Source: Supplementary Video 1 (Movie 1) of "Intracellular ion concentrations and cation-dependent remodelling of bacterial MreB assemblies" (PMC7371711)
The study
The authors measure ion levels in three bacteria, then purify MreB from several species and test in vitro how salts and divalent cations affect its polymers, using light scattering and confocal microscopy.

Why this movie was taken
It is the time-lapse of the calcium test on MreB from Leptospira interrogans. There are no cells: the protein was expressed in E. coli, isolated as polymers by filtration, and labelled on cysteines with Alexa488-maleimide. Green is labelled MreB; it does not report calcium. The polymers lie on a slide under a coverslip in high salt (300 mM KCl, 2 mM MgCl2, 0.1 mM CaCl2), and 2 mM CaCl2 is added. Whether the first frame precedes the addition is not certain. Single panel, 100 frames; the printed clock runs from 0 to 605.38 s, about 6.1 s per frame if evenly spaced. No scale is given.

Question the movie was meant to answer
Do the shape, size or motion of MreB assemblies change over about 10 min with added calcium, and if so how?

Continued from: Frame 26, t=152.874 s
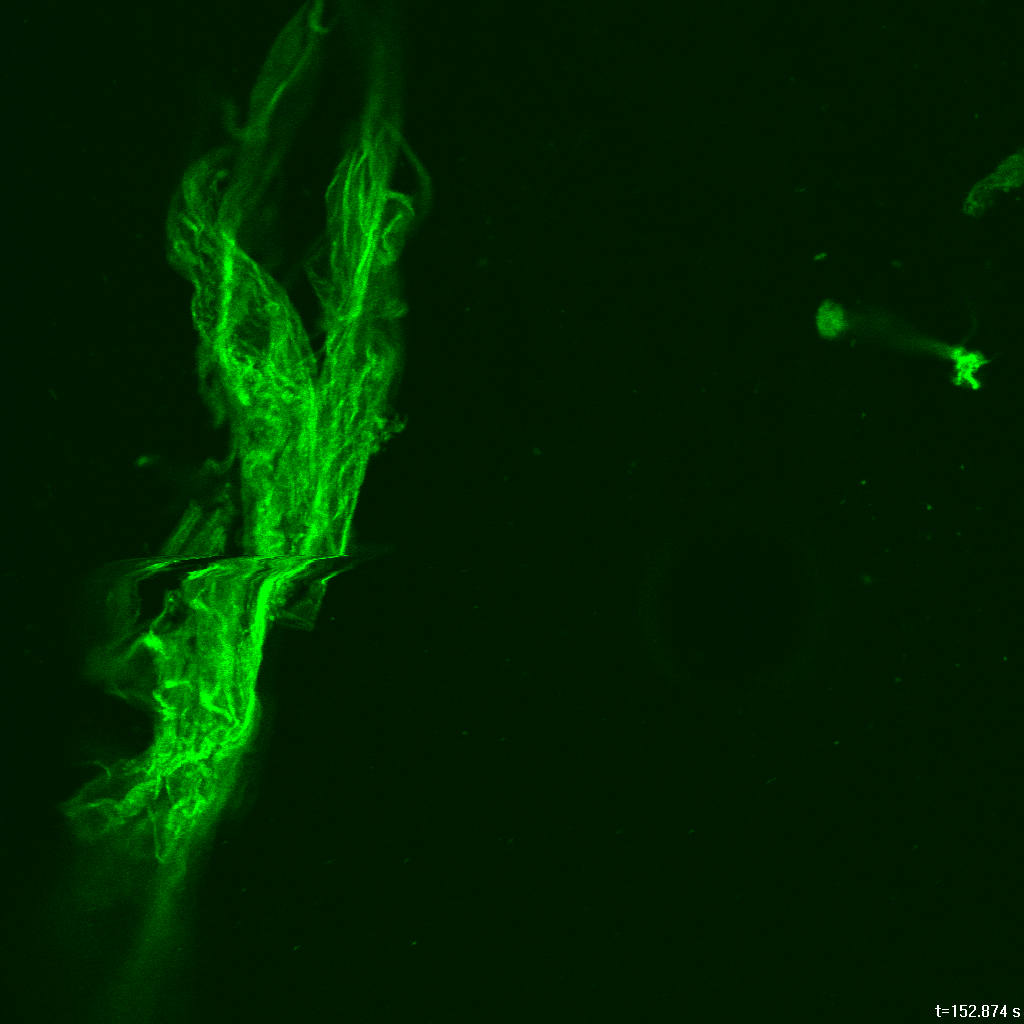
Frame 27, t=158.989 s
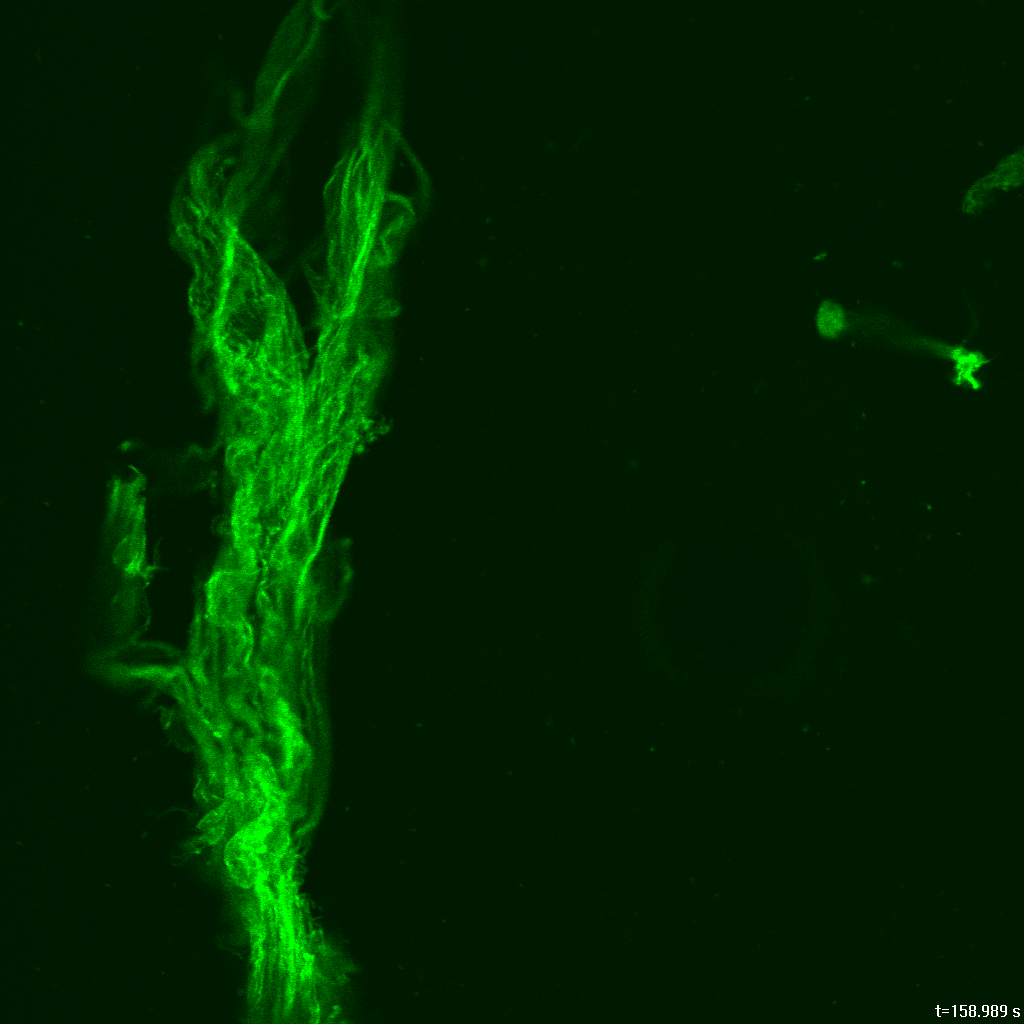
The MreB cable has partly sprung back and come to rest, still as one joined body. This frame has no scan break: strands run unbroken from the fork to the lower edge, so the recoil was over before these lines were recorded. The return is incomplete. The region just below the fork and the side arm sit farther toward the arm's side than before the burst, while the upper trunk and the separate assembly are unmoved. Elastic bundles bent by a transient force, then held by drag or glass contacts, would probably behave this way.

The lower tail is again bright and resolved into parallel strands, which supports its having swung out of focus rather than dissolved. The cable has also regained its width, so the narrowing was bending or rolling, not calcium-driven packing. The side arm stands farther off but still appears tethered through a sharply bent strand. Specks that looked streaked are now mostly dots, suggesting that flow has eased.

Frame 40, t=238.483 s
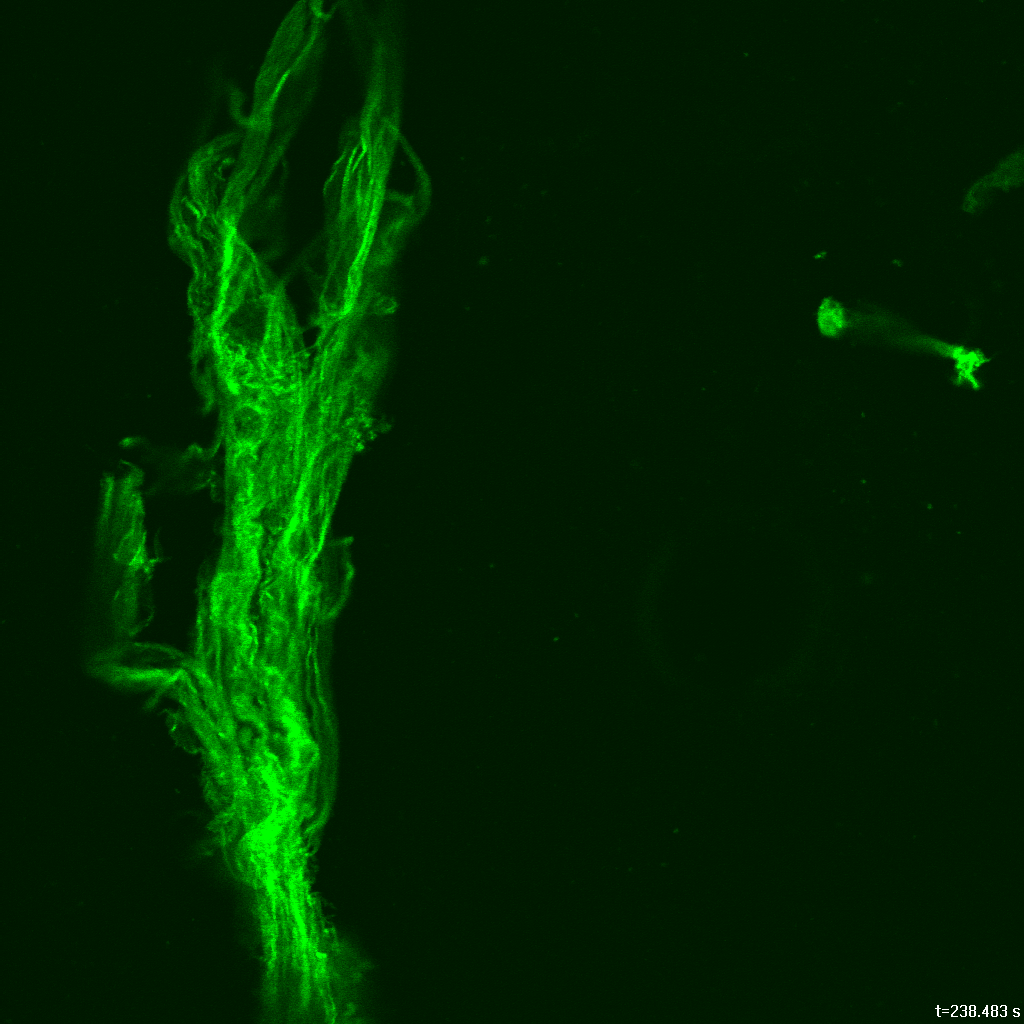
The MreB cable stays assembled and mostly still, apart from one brief kick and a small, slow recovery of its lower end. Near 196 s the scan breaks just below the crowded knot, and the tail beyond it is smeared toward the side arm's side; the smear already curves back before the frame ends. By the next frame, 6 s later, the strands run continuously again in their earlier places, so this displacement was fully reversible as far as can be seen, as elastic bundles would allow. Over the whole interval the knot and tail creep slightly away from the arm's side, probably through slow relaxation, and most of this creep comes before the kick. The side arm hardly moves meanwhile, so it is probably held by drag or glass contact. Disturbances have therefore not ended, but this one leaves no visible lasting bend.

The frayed ribbon, the flank loop and a small ring within the mesh become clearer. The separate assembly's rounded end sharpens too without moving appreciably, which points to a focal change rather than new assembly. The cable neither narrows, shortens nor dissolves, so any calcium effect on packing remains below what this movie can resolve.

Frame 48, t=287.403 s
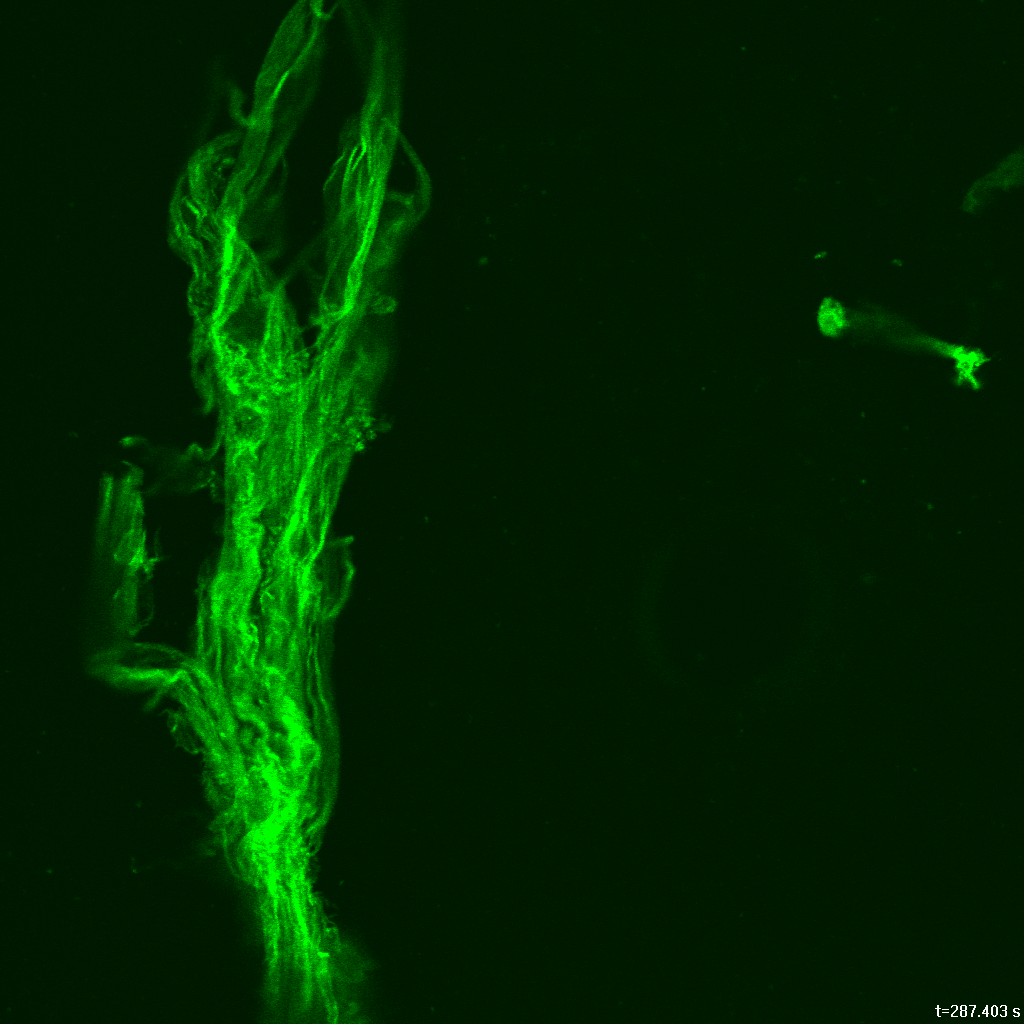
The MreB cable is at rest. For about 49 s its knot, folds, side arm and flank loop keep their shapes and places, with no scan breaks, and the tail's slow return has all but stopped. Any elastic stress left by the earlier kicks has probably relaxed or is held by contacts with the glass. A few specks stay fixed while others come and go as dots, not streaks, so small assemblies probably still drift through the liquid without strong flow.

This calm weakens the idea that calcium steadily drives the motion. In rod-shaped bacteria such as *Bacillus* and *E. coli*, MreB movement depends on wall synthesis, which is absent here, so a still cable is no surprise. No narrowing, fraying or loss is visible, but that does not show calcium is inert: it may have acted before recording, may still be diffusing in, or may alter filaments within bundles too finely to resolve.

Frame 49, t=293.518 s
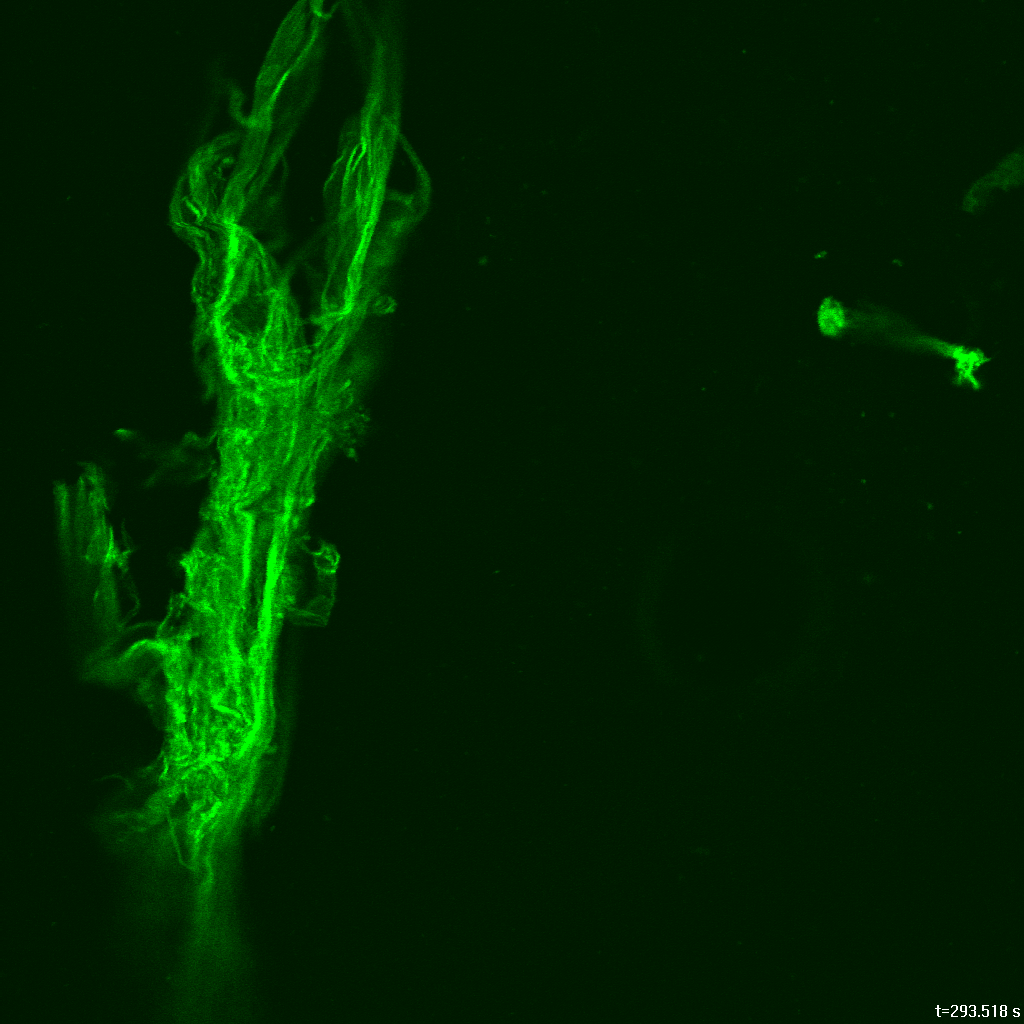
The MreB cable's calm ends abruptly: within one 6 s frame it swings again toward the side arm's side and probably rolls as it goes. The upper trunk barely moves, displacement grows toward the tail, and the side arm travels with the cable, keeping a similar gap, so the bundles stay joined. The frayed ribbon kinks sharply beside the fork, and another sharp offset lies below the knot; these may be motion caught mid-scan.

The lower cable now shows different strands: a bright, straight bundle runs along its far flank where wavy folds lay, the flank loop looks crumpled, and the tail fades to haze. So rapid a change fits turning and tilting out of focus better than calcium-driven packing or dissolution.

The separate assembly and nearby specks stay fixed, and no specks streak, so strong flow has little direct support here. Stored stress released by slipping contacts is also plausible. The preceding calm was therefore only a pause, not evidence that stress had relaxed.

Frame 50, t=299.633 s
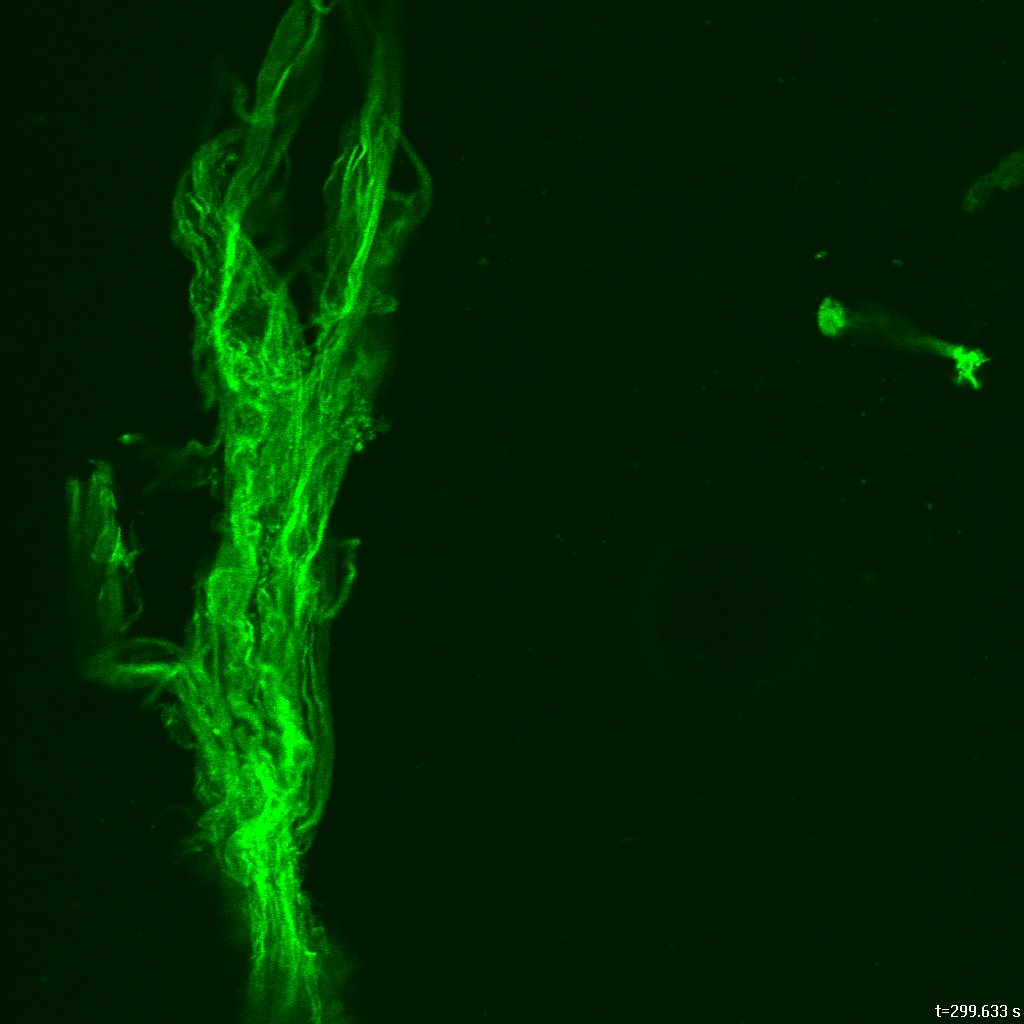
The MreB cable springs back within one frame, swinging away from the side arm's side as a joined, elastic body. Displacement again grows toward the tail while the upper trunk barely moves. The strands now run without a scan break, so the main recoil was probably over before these lines were recorded. The sharp kink in the frayed ribbon has smoothed out, supporting the idea that it was motion caught mid-scan.

The cable also seems to have rolled back. The straight flank bundle gives way to wavy folds, and the hazy tail resolves into bright parallel strands, so nothing had dissolved. The side arm returns less than the cable, widening the gap, and its bent tether is pulled straighter, as if drag or glass contact holds the arm back.

Such reversibility fits a transient pull better than the lasting release of stored stress I suggested last time. The cable is broader again, so calcium-driven packing remains unsupported.

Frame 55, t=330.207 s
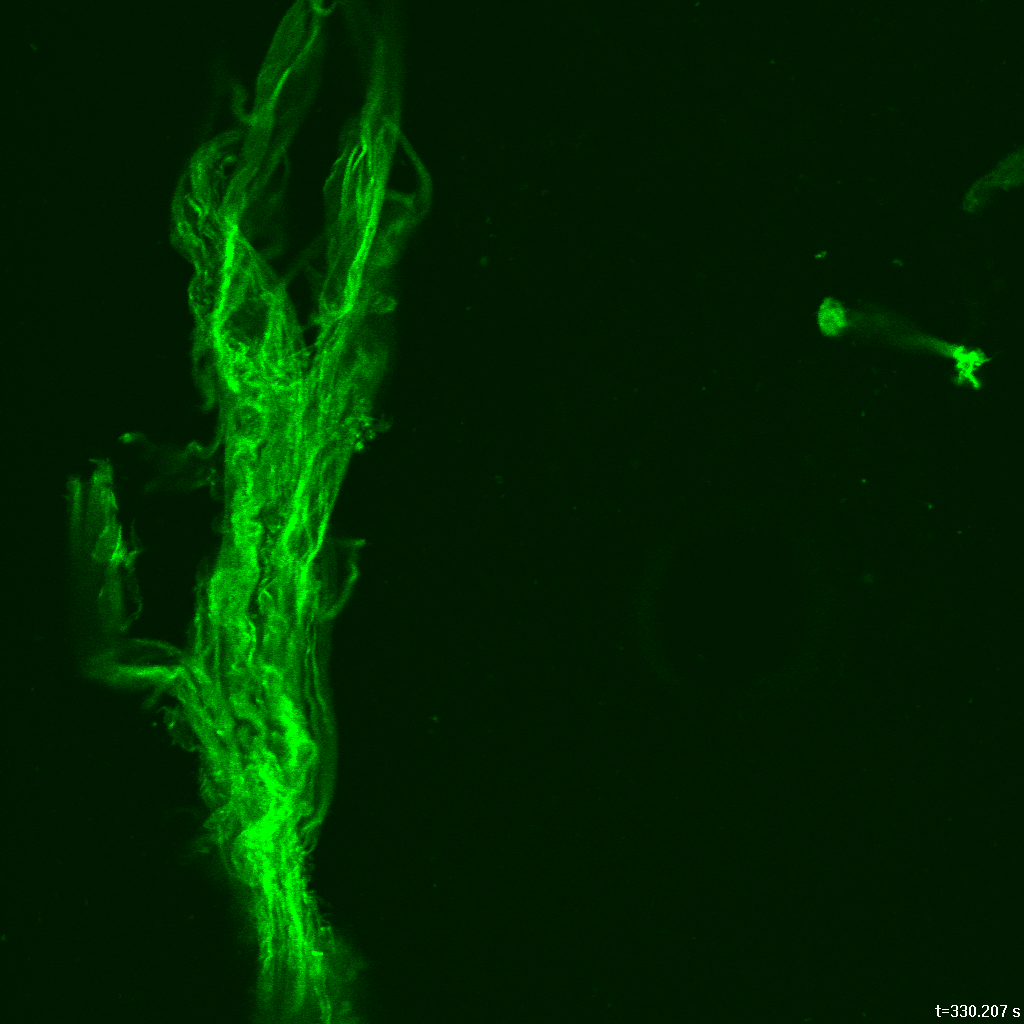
The MreB cable is nearly at rest, with its recoil tapering into a slow creep. Over about 30 s the crowded knot and tail edge a little farther from the side arm's side without a scan break, while the upper trunk and frayed ribbon stay put. The shift again grows toward the free end, and the side arm barely follows. A fast springback followed by a small, slow return is what a viscoelastic bundle network would probably show, with strands sliding past one another or glass contacts yielding gradually. The tail crept the same way after the kick near 196 s, which supports this reading.

The folds, tether and flank loop keep their form, so the last swing broke no contacts that can be seen. A grainy patch beside the trunk dims slightly, but a small focal change could explain that. Width and strand spacing are otherwise steady roughly halfway through the recording, so calcium-driven packing or loss is still not visible, and the creep does not require it.

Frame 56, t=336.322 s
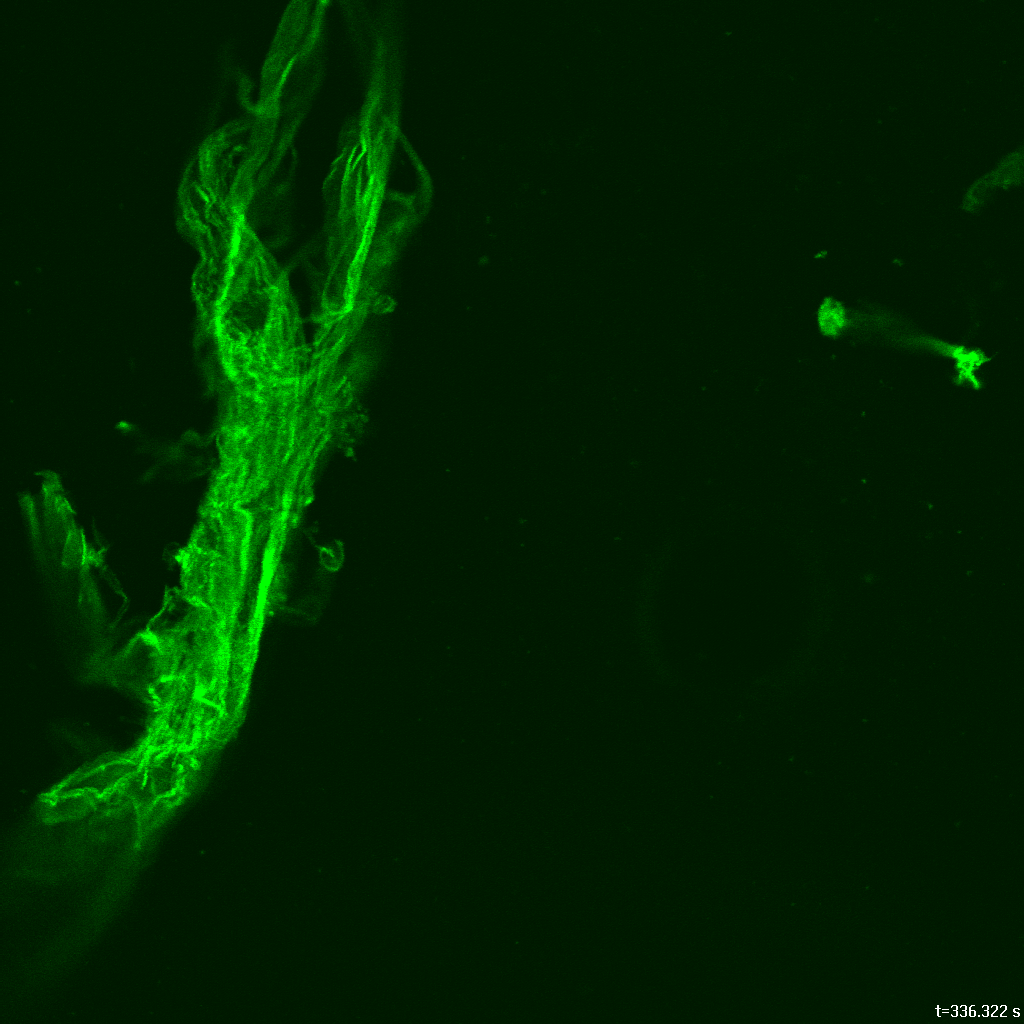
The MreB cable is thrown toward the side arm's side again, ending its slow creep with one of its largest bends so far. The upper trunk hardly moves, the frayed ribbon tips slightly the other way, and displacement grows toward the tail, which now turns sharply aside below the knot and fades into broad haze. The side arm tilts outward but travels less than the cable, so the gap between them closes and the tether slackens and blurs.

The bright, straight flank bundle seen at 293 s reappears where wavy folds lay, so the cable probably rolls about the same hinge each time it is pulled. The tail's ragged ends are most likely strands leaving the focal plane, not calcium-driven breakage, since similar haze resolved back into strands before. The slimmer outline also fits rolling better than packing.

The separate assembly stays fixed and no specks streak. Local drag, a shifting coverslip or a pull on the out-of-focus tail could each supply the force; this frame cannot choose between them.

